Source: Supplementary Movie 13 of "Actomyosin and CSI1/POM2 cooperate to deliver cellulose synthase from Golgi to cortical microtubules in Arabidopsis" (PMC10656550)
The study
The authors film living Arabidopsis seedlings to ask how cellulose synthase, the enzyme complex that makes cellulose at the plasma membrane, leaves the Golgi, and what actin, myosin, microtubules and the protein CSI1/POM2 do in this. CSI1/POM2 links cellulose synthase to microtubules.

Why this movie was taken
It shows the csi1-3 mutant, a T-DNA insertion line in CSI1/POM2, to compare with cells that have the protein. The cells are epidermal cells, by the paper's default from the basal part of 4-day-old dark-grown hypocotyls. Green is GFP-STL2, a tagged Golgi protein; the paper describes the Golgi as ring-shaped in this channel. Microtubules, actin and the plasma membrane are not labelled. One panel, spinning-disk type confocal; the yellow arrow marks the Golgi body to follow. The printed clock runs from 0 to 20 s over 11 frames, about 2 s apart. Scale bar 3 µm.

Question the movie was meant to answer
How do the shape and position of the GFP-STL2-labelled Golgi membrane change over time in a cell of the csi1-3 mutant?

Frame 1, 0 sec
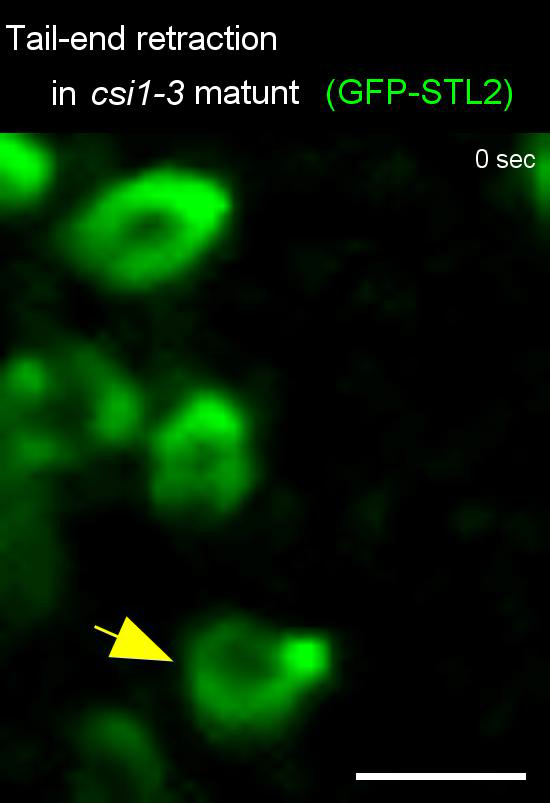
Each fluorescent ring here is one Golgi stack in an epidermal cell, outlined by GFP-STL2. STELLO proteins are Golgi residents known from other work to bind cellulose synthase and help its complexes assemble, so the reporter shows Golgi membrane, not the enzyme or its delivery. Plant Golgi stacks are separate, mobile units. Myosin XI motors pull them along actin, and they often pause near cortical microtubules, where cellulose synthase complexes are delivered to the plasma membrane. CSI1/POM2 normally couples those complexes to microtubules. In csi1-3 that link is lost or strongly reduced, so the movie tests whether Golgi membrane can still be drawn out and pulled back without it. The forces must be inferred, because actin and microtubules are unlabelled.

At 0 s the marked Golgi is already asymmetric: a dim ring, roughly 2 µm across, carries a compact knob of concentrated STL2 on the side away from the arrow. The knob is continuous with the ring and is probably a short membrane protrusion, perhaps held by the cytoskeleton, although a tilted rim or a small overlapping body could look similar. Neighbouring stacks also have uneven rims, and one is elongated, so uneven labelling alone does not imply pulling. The caption names tail retraction, but one frame cannot show movement.

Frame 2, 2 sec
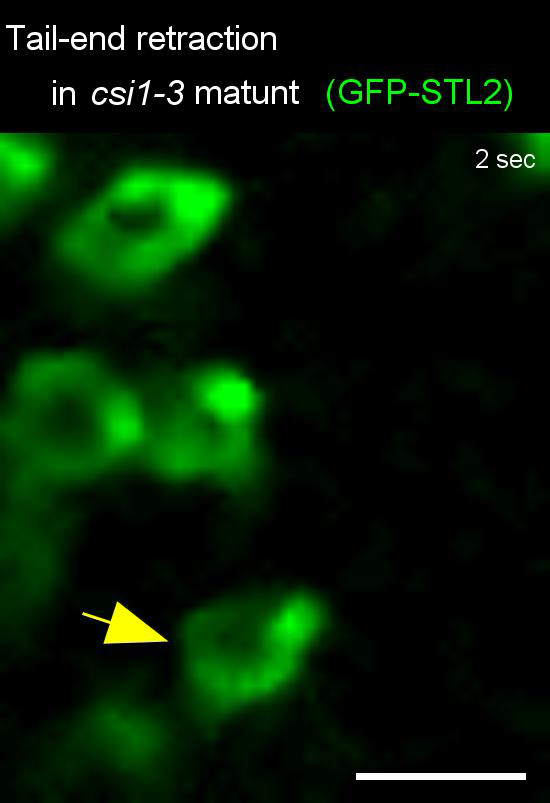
The marked Golgi is moving and reshaping as one unit, with its STL2-rich knob still attached. Over 2 s the ring shifts by about 0.4 µm, while the knob moves somewhat farther in much the same direction and spreads from a compact spot into a short streak along the rim. Because the knob travels too, it is not behaving like a point pinned to a fixed site, which weakens my earlier suggestion that the cytoskeleton was holding it in place. The body may be turning or tilting while myosin or local cytoplasmic flow carries it. The stack just above it and the dim one below shift similarly, but the uppermost barely moves, so flow is plausible and whole-field drift less so.

The stack above also changes: its broad bright cap becomes a compact knob at one corner. Concentrated STL2 membrane can therefore form on Golgi in csi1-3 within seconds, although a change in tilt could mimic this. No drawn-out tail or retraction is clear yet.

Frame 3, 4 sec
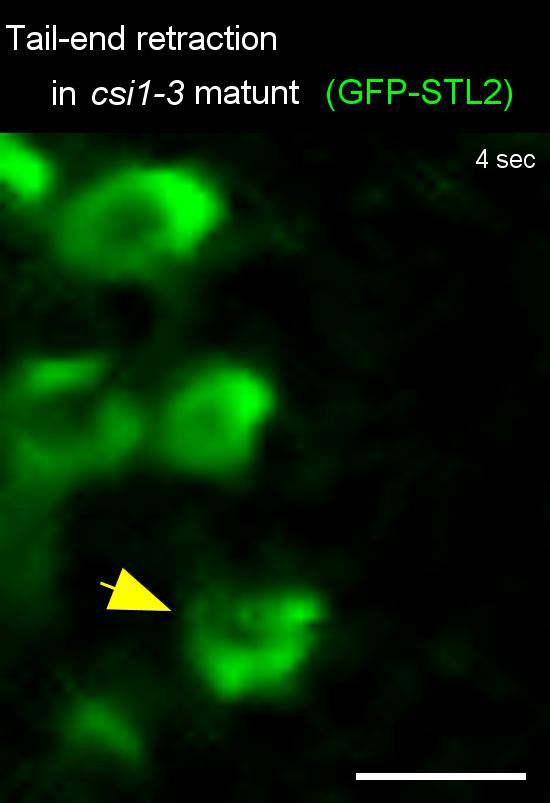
The marked Golgi has nearly stopped travelling, moving no more than about 0.2 µm, but its membrane is still reshaping. The STL2-rich streak has shrunk to a narrow tip projecting slightly from the far side, while the lower rim has brightened and the side nearest the arrow stays faint, so the ring now looks like an open C. The cisternae may be turning or tilting in place, bringing a different part of the rim into focus. Lateral movement of STL2 or bending of the rim could look the same. The small tip is too short to call a tail.

The stack above has rounded up, its knob spreading back into a broad cap, so that knob was a passing state and tilt now seems likelier than a lasting protrusion. The dim body below moves about 0.5 µm, mostly sideways, while the marked stack and the one above shift only about 0.2 µm. Shared flow therefore explains this interval poorly; the stacks are probably being moved or held individually, perhaps by actin and myosin, even with CSI1 disrupted.

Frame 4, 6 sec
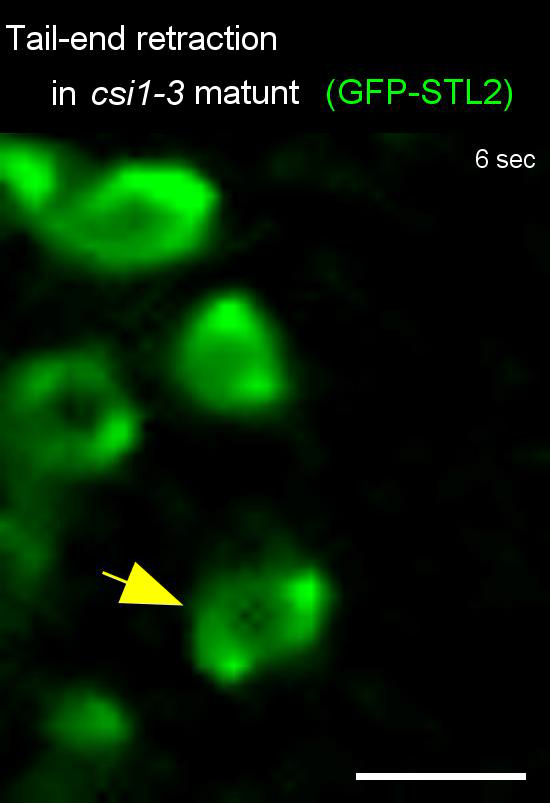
The marked Golgi moves again, by about 0.4 µm, while its STL2-labelled membrane closes from an open C back into a more complete ring. The side nearest the arrow is visible again, so the gap at 4 s was probably a tilt or focus effect rather than a real break. STL2 is now concentrated in two spots, at the lower end and the far upper corner. These may be rim regions seen edge-on, or membrane beginning to be stretched between two points: the upper corner advances slightly farther than the lower end, about 0.4–0.5 against 0.3 µm, but neither extends into a tail.

The stack above, if it is the same body, travels about 1.1 µm, or roughly 0.6 µm/s, and becomes teardrop-shaped with its STL2-rich tip leading. That suggests a pull from the front, probably by myosin on actin, although tilt could contribute. Because its neighbours move much less, individual transport fits better than shared flow, and it evidently persists in csi1-3.

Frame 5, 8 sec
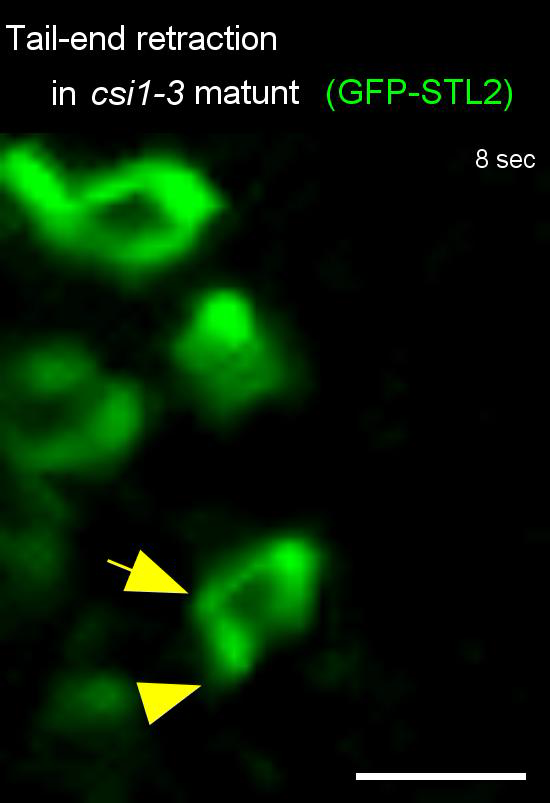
The marked Golgi is now drawing out a short tail: its main body moves away while its lower end stays almost where it was. The STL2-rich upper corner advances about 0.6–0.7 µm, but the lower tip shifts by only about 0.1 µm. The lower rim between them pulls inward, leaving a tapered, STL2-rich extension roughly 1 µm long, still continuous with the ring and now marked by the authors' arrowhead. This favours the stretching reading of the two spots at 6 s, with the lower one as the start of the tail.

Unequal movement of the two ends suggests a pull on the body, probably by myosin on actin, against a hold at the tip, possibly at the cell cortex or a microtubule. If so, that hold does not require normal CSI1. Tilt could still exaggerate the taper, and the tail has not retracted yet.

The stack above has paused, its STL2 gathered into one end, so neighbouring stacks still behave independently.

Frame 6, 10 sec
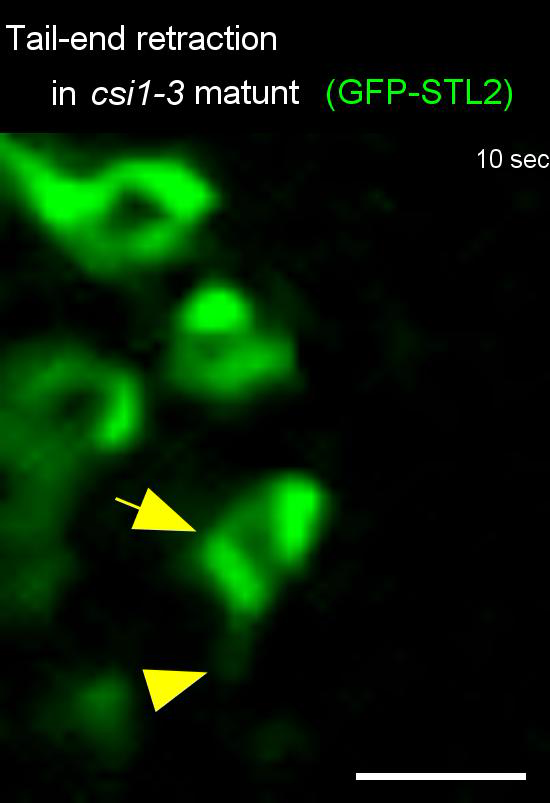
The marked Golgi pulls away while a thin membrane tail stays behind, so the stretching begun at 8 s is now clear. Its body advances about 1 µm in 2 s (roughly 0.5 µm/s), away from the arrowhead, yet the faint tail still ends within about 0.2 µm of the earlier lower tip. The tail spans roughly 1 µm, and tilt alone explains such a strand poorly. A pull on the body, probably by myosin on actin, against local tethering or drag at the tip fits better, and it occurs in csi1-3. What holds the tip remains unknown.

Most STL2 travels with the body, in two bright rim segments. The tail is dim, probably because it is a narrow tubule with little membrane or STL2, or lies partly out of focus. This corrects my 8 s reading: much of that bright taper was rim that has since moved on. The stack above hardly shifts, arguing against whole-field drift. The tail has not yet retracted.

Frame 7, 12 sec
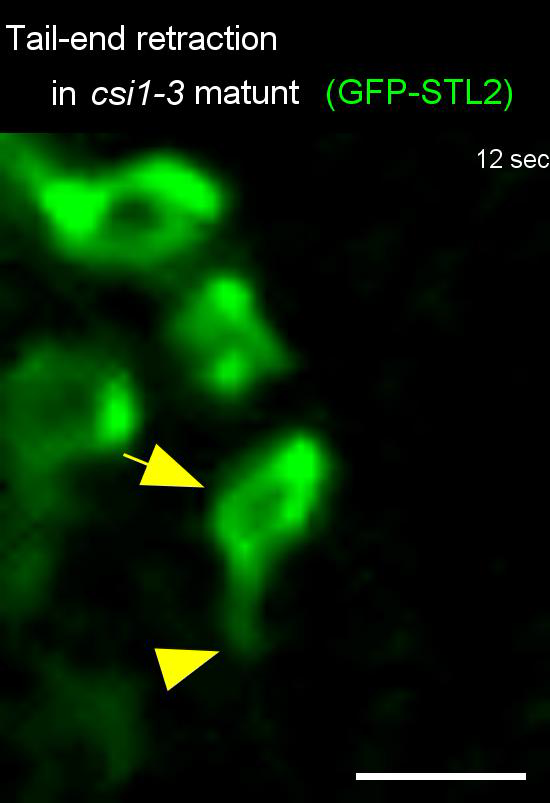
The marked Golgi keeps drawing out its tail, which is now about 1.9 µm long, up from roughly 1 µm. The ring's centre advances about 0.7 µm (roughly 0.3–0.4 µm/s) and its lower rim moves slightly farther, while the tail tip follows by only about 0.3–0.4 µm. The tip is therefore creeping rather than fixed: its hold may be slipping, or tension in the membrane may be starting to pull it in. Because the tail still lengthens, this is not yet net retraction.

The STL2-labelled tail is brighter and runs unbroken into a ring that has narrowed into a teardrop, with most STL2 at the leading end. Rim membrane has probably been drawn into the tail, although better focus could also brighten it. The persistent, longer strand strengthens the case for real stretching in csi1-3. The neighbouring stack above reshapes into two STL2-rich spots while barely travelling, so shared drift cannot explain the pull.

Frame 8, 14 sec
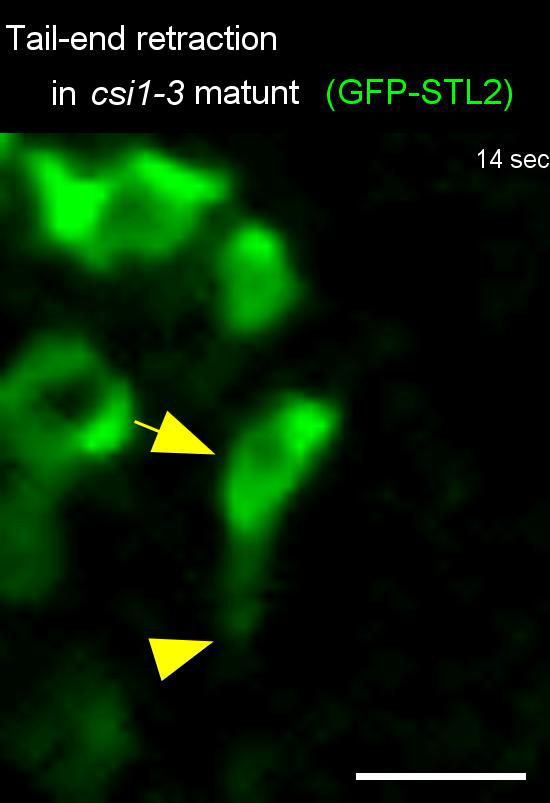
The marked Golgi is still being stretched rather than retracting. Its leading, STL2-rich end advances about 0.7 µm (roughly 0.35 µm/s), while the tail tip follows by only about 0.3 µm. The tip's creep is about as small as in the previous interval, so its hold is yielding slowly, and this is not the start of recoil.

Most of the new stretch is in the body: it lengthens into a spindle with a smaller central opening, and the lower part of the ring thickens toward the tail base. The tail itself stays near 1.9 µm but is dimmer, perhaps because it is thinning under tension or leaving focus. Front-to-tip length grows from about 4 to 4.4 µm.

The stack above now compacts and travels about 1.1 µm in a similar direction, while the uppermost stack barely shifts. A shared actin track or local streaming could pull both bodies; either way, the lagging tip implies resistance that does not need normal CSI1.

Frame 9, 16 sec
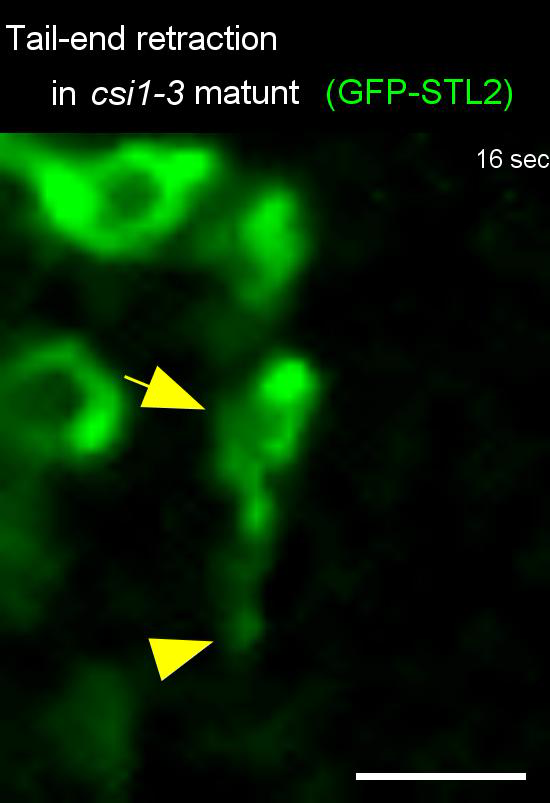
The marked Golgi reaches its greatest stretch so far, because its body keeps moving while the tail tip stays held. The STL2-rich front advances about 0.7 µm, but the tip stays within about 0.2 µm of its 14 s position, so front-to-tip length grows from about 4.5 to 5.2 µm. The hold has lasted through this interval in csi1-3, with no retraction yet.

The new length now appears in the tail, which extends from about 1.9 to nearly 3 µm as the lower end of the spindle narrows into it. Rim membrane is probably being drawn into the tubule. STL2 forms a bead near the tail base and a fainter one at the tip; these could be trapped cisternal membrane, swellings along a tense tubule, or stretches in better focus.

The stack above advances similarly and gains a dim trailing taper, while the other ringed stacks barely shift. That fits a shared actin track or local streaming, not whole-field drift.

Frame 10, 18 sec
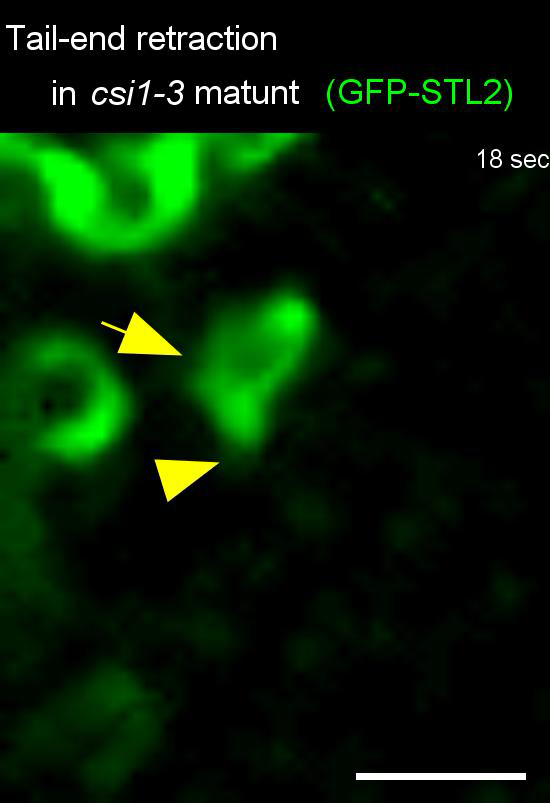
The tail has now retracted: its hold gives way and the marked Golgi gathers itself up within one 2 s interval. The tip, nearly still since 14 s, jumps about 3.3 µm toward the body (at least 1.7 µm/s on average), while the STL2-rich front advances only about 1.1 µm. Front-to-tip length falls from about 5.3 to 3.0–3.3 µm. Because the tip outruns a body that is still moving forward, release and recoil of tense membrane fits better than the Golgi backing up onto its tail.

The body widens from a spindle into a tapered ring, and STL2 brightens in a thick stub at its rear, probably because tail membrane has flowed back. The tail held about a quarter of the STL2 signal at 16 s, yet the total for the stack is essentially unchanged and no clear remnant stays at the old tip, so breakage with loss of a fragment is unlikely. In the authors' movie with labelled cellulose synthase, a tail that breaks leaves a small carrier behind; here the attempt probably yields none.

The stack above has left its place, probably travelling onward or out of focus, while the ringed stack beside the marked one hardly moves. Stretching and retraction therefore both occur without normal CSI1; what released the tip is unseen.

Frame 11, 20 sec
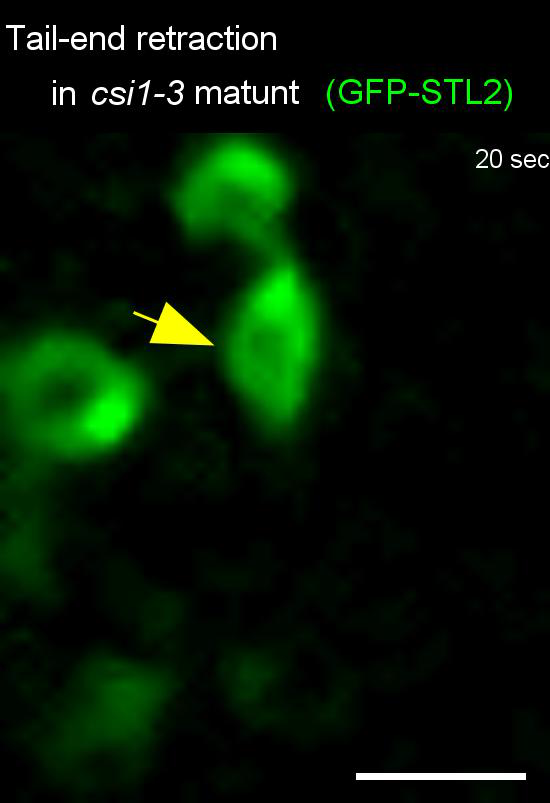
The marked Golgi is settling after the recoil: its rear stub has been absorbed and the stack is again a closed, tail-less ring. The rear end moves only about 0.8 µm, partly sideways, against 3.3 µm in the previous interval, so the fast phase is over. STL2 has thinned at the rear and now lines a lens-shaped rim around a dimmer centre, probably as tail membrane spreads back into the cisternae. Front-to-rear length stays near 3 µm, so the shape has not fully rounded.

The body advances only about 0.4–0.5 µm, so the front's speed-up at 18 s did not last and is weak evidence for lost drag. The bright uppermost stack, which had only crept until now, has left its place, and a cap-shaped stack lies ahead of the marked one. The cap could be that stack, moved by about 2 µm, or the one that disappeared at 18 s. An STL2 strand, brighter than most of the lost tail was, joins the cap to the marked Golgi's front; it could be contact, the other stack's own tail or optical overlap. The ringed neighbour barely moves.

This csi1-3 Golgi thus completed stretching, tail formation and retraction, so normal CSI1 is not strictly required; one event cannot show whether its frequency or speed is altered.

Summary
Golgi stacks in plant cells are separate, mobile units, known from other work to be pulled along actin by myosin XI. In this csi1-3 cell, GFP-STL2 outlines each stack's membrane. From 0 to 6 s the marked Golgi is a roughly 2 µm ring that shifts slightly and reshapes, partly perhaps by tilting. From 8 s its body moves off at about 0.3–0.5 µm/s while its rear end lags. A thin tail is clear at 10 s, and by 16 s the ring has become a spindle, with a front-to-tip length of about 5.3 µm and about a quarter of its STL2 signal in the tail. Between 16 and 18 s the tip jumps about 3.3 µm toward the body, and the stack's total signal does not fall, so the tail was drawn back rather than shed. By 20 s the stack is a closed, lens-shaped ring about 3 µm long, without a tail. The likely mechanism is a motor pull on the body against a hold or drag at the tip, then release and elastic recoil. Neighbouring stacks move independently, so whole-field drift cannot explain the event.

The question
The movie answers the descriptive question clearly for one Golgi. In csi1-3, the STL2-labelled membrane changes from a ring (0–6 s) to a body with a growing tail (8–16 s), then retracts (18 s) and becomes a compact ring again (20 s). Its centre travels about 6 µm overall, mostly after 8 s. Stretching and retraction therefore do not strictly require normal CSI1. The authors' companion movies help to place it. In a cell with tagged CSI1, a tail whose end lacks CSI1 signal is also held, for roughly 30 s, before it retracts. With microtubules labelled, they attribute retraction to detachment of the tail end from a microtubule. Where a tail breaks instead, it leaves a small body carrying STL2 and cellulose synthase; here none is seen, so this attempt probably released no carrier. One event gives no frequency or typical speed, so it cannot show whether losing CSI1 makes retraction commoner. With actin, microtubules and cellulose synthase unlabelled, it cannot show what pulls, what holds the tip, or whether the tail carried enzyme.

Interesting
First, the tip yields in two ways: it creeps by about 0.3 µm per interval until 14 s, stays nearly still to 16 s, then recoils within 2 s. A slipping hold that finally lets go would look like this. I am confident of the final release, but the creep is close to what can be measured on so dim an end. Faster imaging with labelled microtubules, actin and cortical ER, plus oryzalin or latrunculin B, would test it.

Second, STL2 stays concentrated at the leading end during stretching, while the tail is dim with bead-like spots at 16 s. The pull may act on one cisternal region, and a tense tubule may be swelling locally. The authors report that the cis-Golgi marker SYP32 does not enter such tails, and that the trans-Golgi network marker SYP61 does not colocalize with STL2 during stretching, so the membrane drawn out may be a selected part of the stack. Confidence is low to moderate here, since focus matters. The same markers in csi1-3, with super-resolution imaging, would help.

Third, a neighbouring stack moves along a similar path, and at 20 s an STL2 strand joins a cap-shaped stack to the marked one, just after the bright uppermost stack has left its place. They could share an actin track or be in contact, but the cap's identity is uncertain and overlap is possible, so confidence is low. Actin labelling, z-stacks and photobleaching one stack would distinguish these.

